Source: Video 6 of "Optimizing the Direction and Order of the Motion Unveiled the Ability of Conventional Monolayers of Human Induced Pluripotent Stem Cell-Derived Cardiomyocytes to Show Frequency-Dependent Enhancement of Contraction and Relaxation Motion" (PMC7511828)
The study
The authors grow one-layered, high-density sheets of human iPSC-derived cardiomyocytes (iCell Cardiomyocytes 2) on a 64-microelectrode array. They pace the sheets electrically and record field potentials and cell motion together, to test how pacing site and oxygen supply affect the beating.

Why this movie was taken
It shows a sheet paced through a pair of neighbouring electrodes at the site called Edge; companion movies show spontaneous beating and pacing at another site. It is a label-free, grey-scale phase-contrast view; no colour map is visible in the first and last frames. The regular grid of dark squares is the electrode array. The related figures used 95% O2 + 5% CO2, 37°C and, for the motion traces, 1 Hz pacing; that these apply to this file is likely but not stated. Images were acquired at 150 frames per second; playback speed is not given and many frames are repeated. The observation area was 1,365 × 1,365 µm; no scale bar or clock is visible.

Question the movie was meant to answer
Where, when and in which directions does the sheet move when paced at this site?

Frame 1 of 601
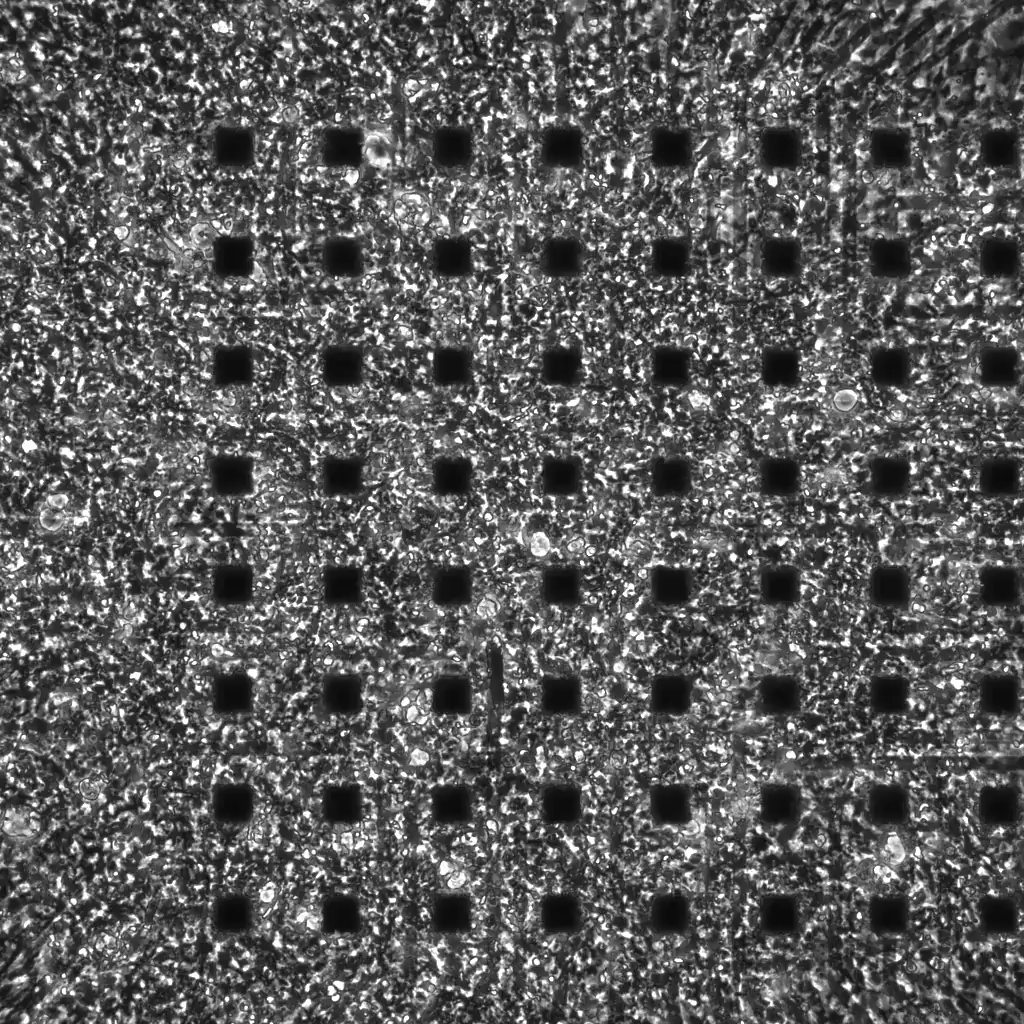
The system is a one-cell-thick sheet of human iPSC-derived cardiomyocytes, mechanically joined to one another and anchored to the array beneath. In cardiomyocytes generally, a pacing pulse depolarises the cells by the electrodes, and current through gap junctions brings neighbours to threshold. In each cell, calcium entry and release from the sarcoplasmic reticulum let myosin pull on actin; calcium removal then allows relaxation. In comparable human stem cell-derived sheets the electrical wave travels at roughly 9-12 cm/s (PMC7844414, PMC5339708), so it would cross this field in about 11-15 ms, or about two original camera frames. Any order of activation should therefore show only in the first few frames of the far slower contraction. Because every cell pulls on its neighbours, local displacement reflects the balance of forces and anchorage as well as activation order. Pacing at Edge tests how far the stimulation site shapes that pattern.

Here the cells cover the array and its surroundings without an obvious gap, so excitation has continuous tissue to cross, although phase contrast cannot show gap junctions. Scattered bright, rounded bodies are probably dead or loosely attached cells. The sheet is probably between beats, but a single frame cannot separate rest from held contraction. The fixed electrodes provide the reference for later movement.

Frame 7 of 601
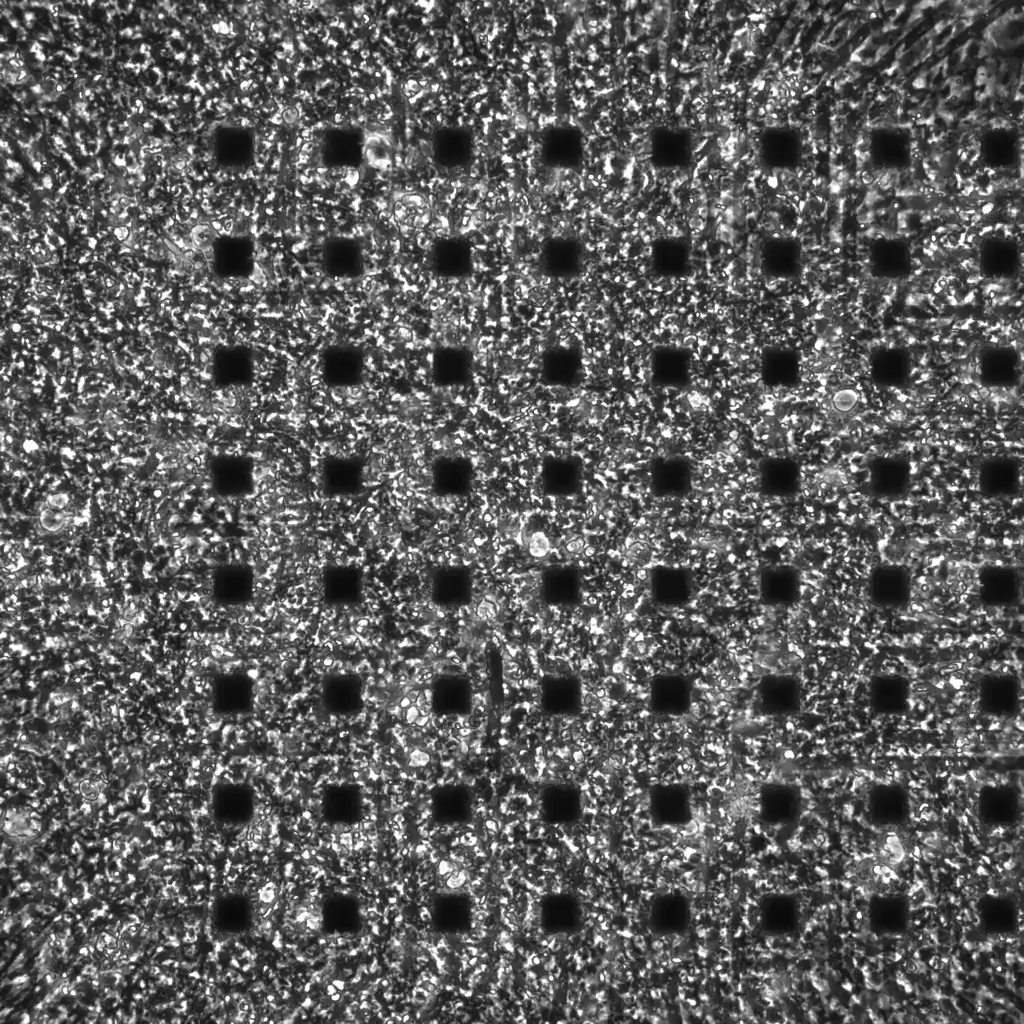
The sheet starts to contract at once. Within six frames, about 40 ms if these are consecutive camera images, cells across the field have moved by a median of about 0.9 µm, and the fastest by about 2 µm, while the electrodes stay put. That rise fits the start of a twitch, when released calcium lets myosin pull on actin.

The pull has a clear direction: nearly every part of the sheet moves toward the array corner nearest the dark strip between the inner electrodes. Cells beyond the array's fully visible outer column move inward, and cells among the inner electrodes move back toward that corner. Cells that shorten first draw in neighbours that are still slack, so the point of convergence probably marks the tissue excited first, and the Edge pair may lie near it. The stimulus itself is not shown, and uneven anchorage could also bias the direction.

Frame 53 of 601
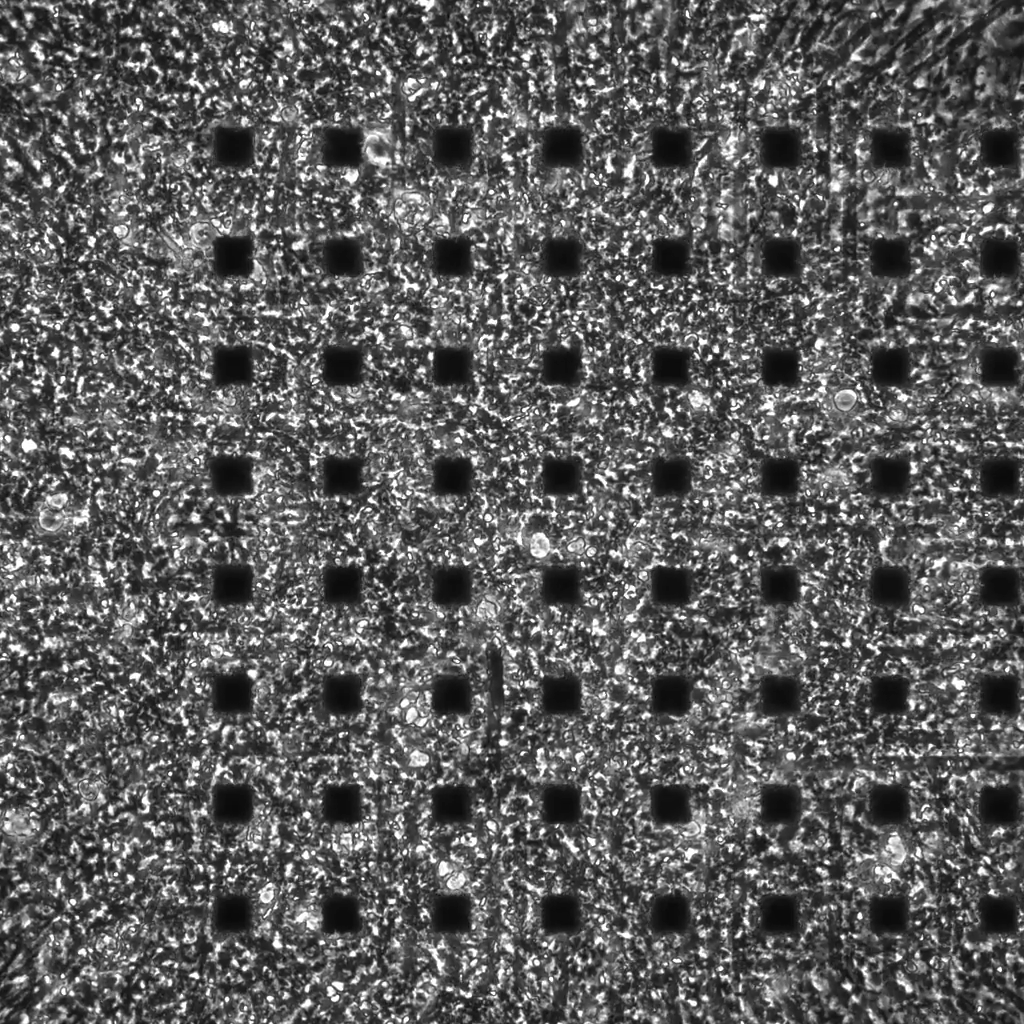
The sheet completes its contraction and lets go. Displacement flattens into a plateau and peaks near frame 29, at a median of about 1.5 µm and up to about 4 µm among the fifth and sixth electrode columns, level with the dark strip. By then the cells no longer pull toward the array corner but toward the middle rows, between the second and third columns. Probably the cells excited later have reached full force, so the meeting point now reflects the sheet's balance of strength and anchorage more than its order of activation.

The cells fall back near their starting places by about frame 45, as expected when calcium is pumped away and myosin detaches. They do not stop there: at frame 53 most have moved outward past rest, by a median of about 0.8 µm. Cells inside the field may have relaxed while tissue outside still shortens and stretches them; elastic rebound is another possibility. Both are guesses.

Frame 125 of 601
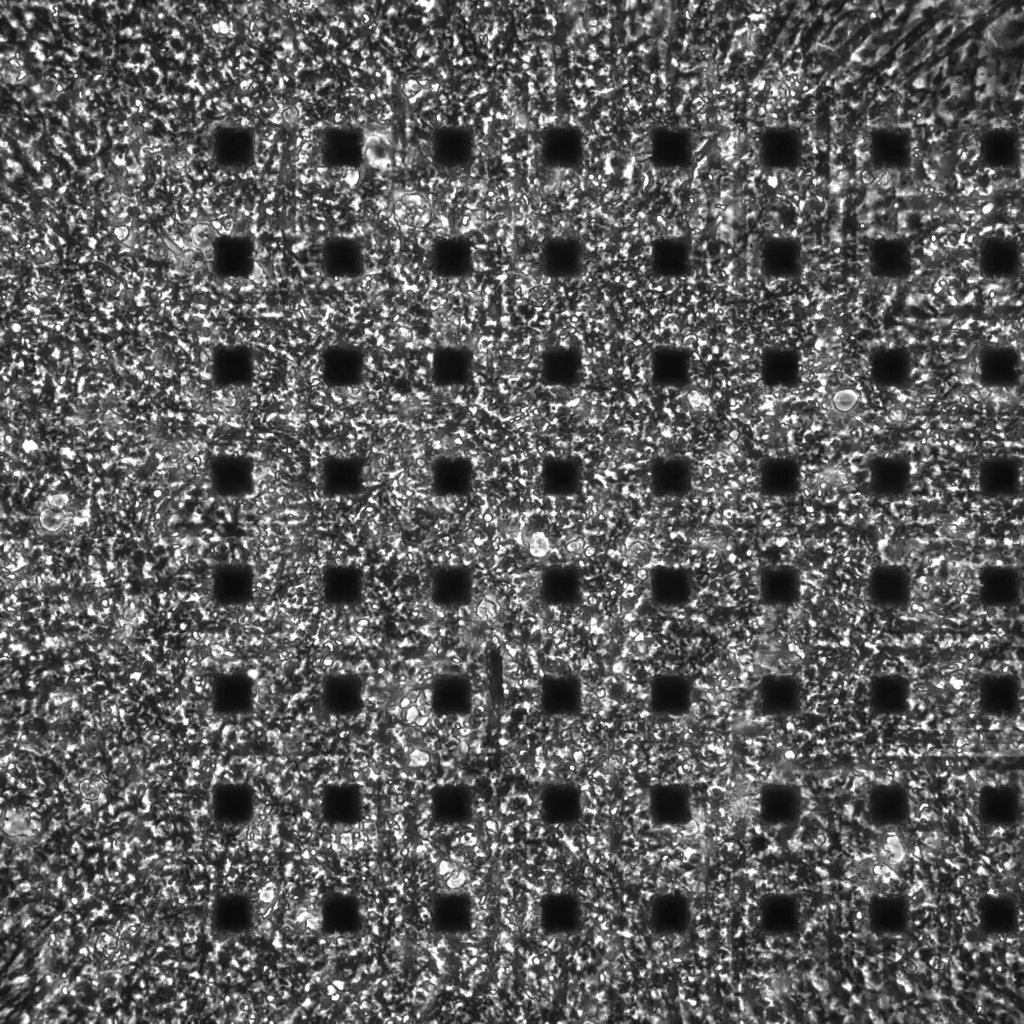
The sheet finishes its first beat, rests, and starts a second. The outward displacement peaks near frame 59, at a median of about 1 µm and up to about 3 µm among the inner electrodes, then dies away by about frame 75. For the next 45 frames or so the cells stay within about 0.1 µm of their resting places. This is diastole: calcium is low, few myosin heads are bound, and junctions and anchorage hold the sheet in its original shape.

Between frames 121 and 125 the cells move again, and by frame 125 the median displacement is about 0.7 µm, toward the same array corner as before. Onset to onset is 120 frames. If pacing is 1 Hz, each frame of this file stands for about 8 ms. The first beat then took about 0.25 s to reach its peak and about 0.6 s to finish, in the usual range for these cells. The repeat of both direction and onset supports a beat driven from a fixed site.

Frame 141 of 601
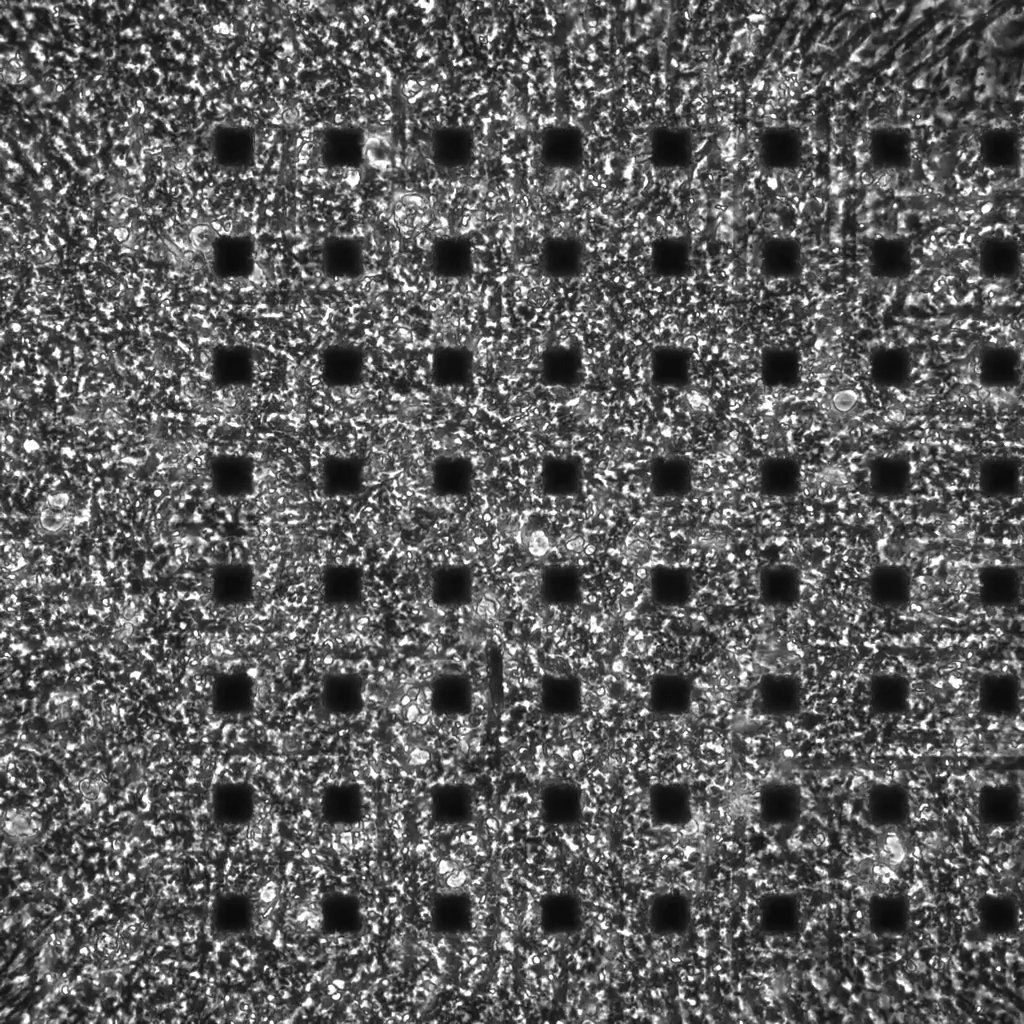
The sheet climbs to the plateau of its second contraction. Median displacement doubles from about 0.7 to 1.4 µm in 16 frames, about 0.13 s if pacing is 1 Hz. Most of the gain comes by frame 129, as expected when calcium release is brief and force then builds more slowly. The attached bodies ride with the cells beneath them while the electrodes stay fixed.

The direction of pull turns during the rise. At first the cells converge on the array corner nearest the dark strip; by frame 141 they converge about half a millimetre away, near the middle rows between the second and third columns. Cells beside the strip actually reverse, moving toward the corner and then away from it. Early-firing cells probably win the tug first, and later-firing cells then pull back as they reach full force. Direction at the plateau is therefore a poor guide to where the beat began.

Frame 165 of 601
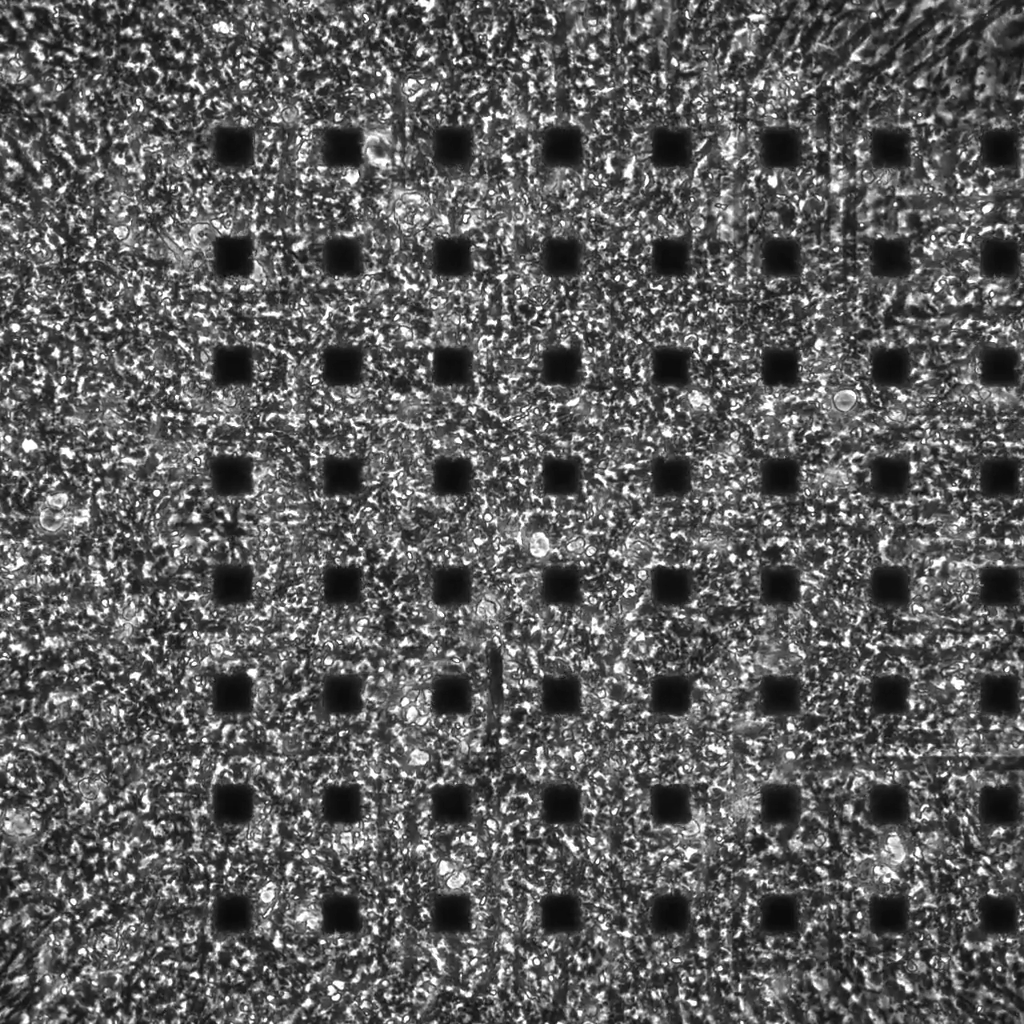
The sheet holds its second contraction briefly and then relaxes. Displacement peaks near frame 147, at a median of about 1.5 µm and about 4 µm where cells move most, among the fifth and sixth columns level with the dark strip. By frame 165 it has fallen to about 0.4 µm. If pacing is 1 Hz, the fall takes about 0.15 s, which suits calcium being pumped back into the sarcoplasmic reticulum and out of the cell while myosin lets go of actin.

The convergence on the middle rows persists through most of the fall, so the sheet unloads broadly rather than from one side. Unequal movement along the way need not mean unequal force: cells near the balance point are pulled from all sides and hardly move, although they may be under as much tension as their neighbours.

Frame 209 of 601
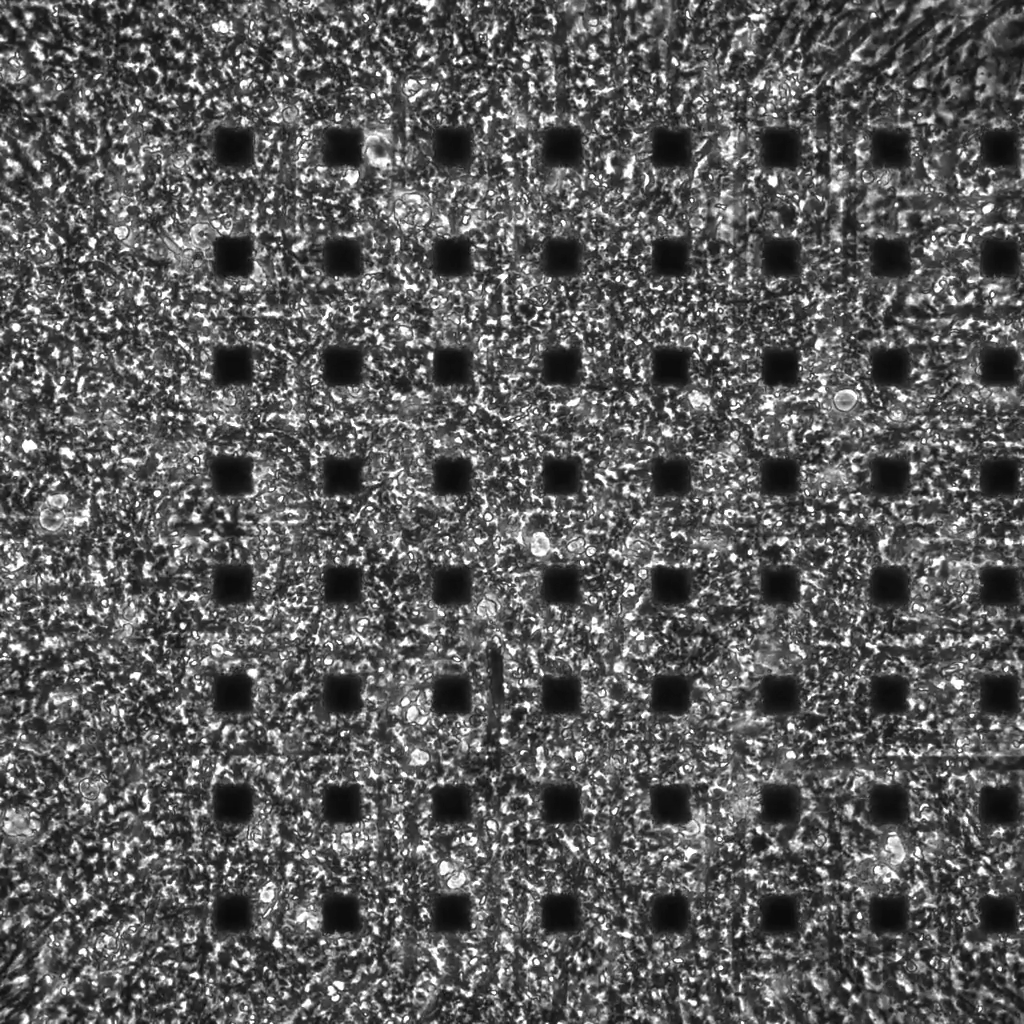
The sheet swings outward past its resting shape and then settles into diastole. The outward phase peaks near frame 177, at a median of about 1.1 µm and about 3 µm among the inner electrodes beside and beyond the dark strip. Almost all cells then move away from the middle of the array, roughly opposite to the contraction. By about frame 195 they are back, and at frame 209 they sit within 0.1 µm of rest.

The outward phase is nearly as large as the contraction in places, so simple recoil is an incomplete explanation for a thin sheet held down by adhesion. Cells here may be slack already while tissue beyond the field, activated or relaxing later, still shortens and stretches them. That remains a guess, because the surrounding sheet is not visible. The full return shows that the cells keep their attachments through the beat.

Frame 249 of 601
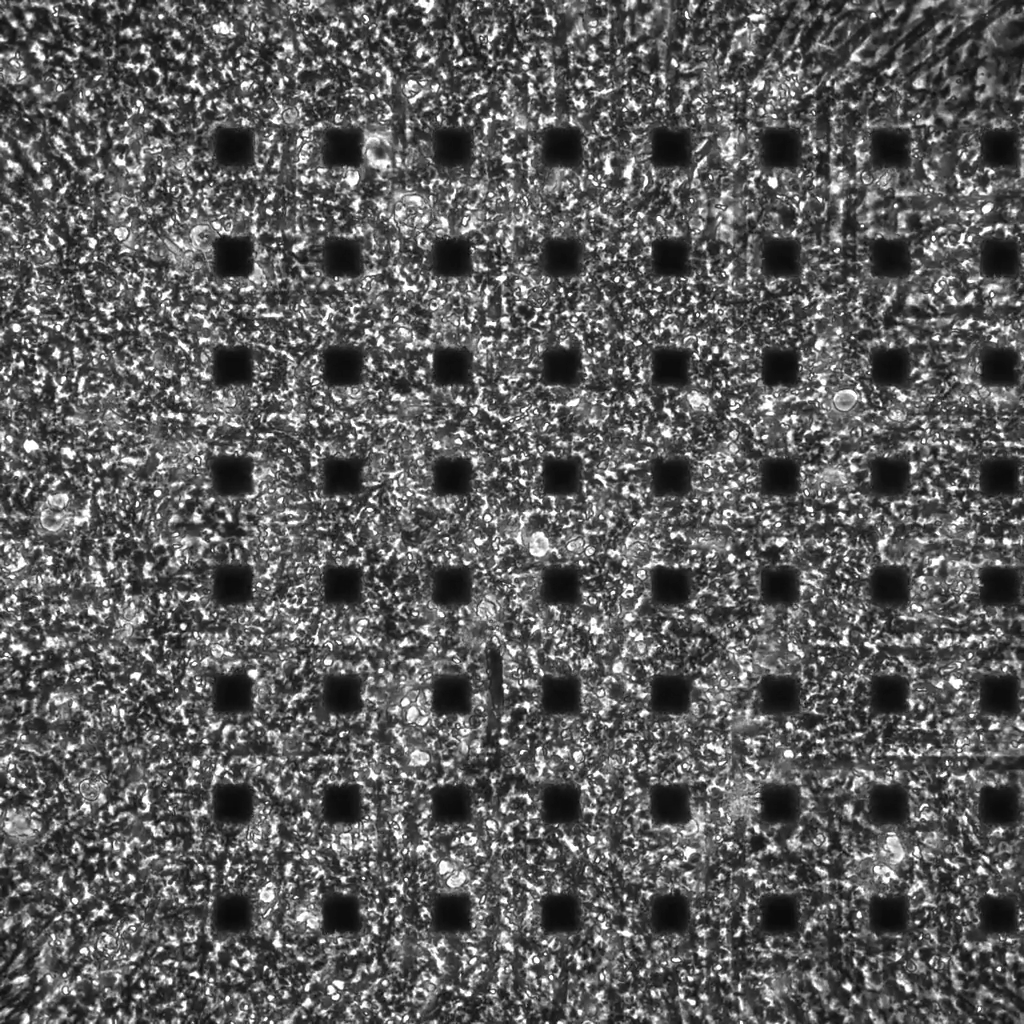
The sheet rests until about frame 241 and then starts its third contraction. By frame 249 the cells have moved a median of about 1.2 µm in eight frames, about 65 ms if pacing is 1 Hz, and again toward the array corner nearest the dark strip. The speed and the shared direction fit calcium-activated shortening spreading through coupled cells, not a focus change, which would not draw the whole field toward one point.

The three onsets are 120 frames apart to within about a frame, so the rhythm is steady, as captured pacing should make it. In the companion movie of spontaneous beating, beats of the same sheet come about 273 frames apart; if both files play at the same rate, the paced sheet beats faster than its own rhythm. That also favours capture, although no stimulus marker is visible.

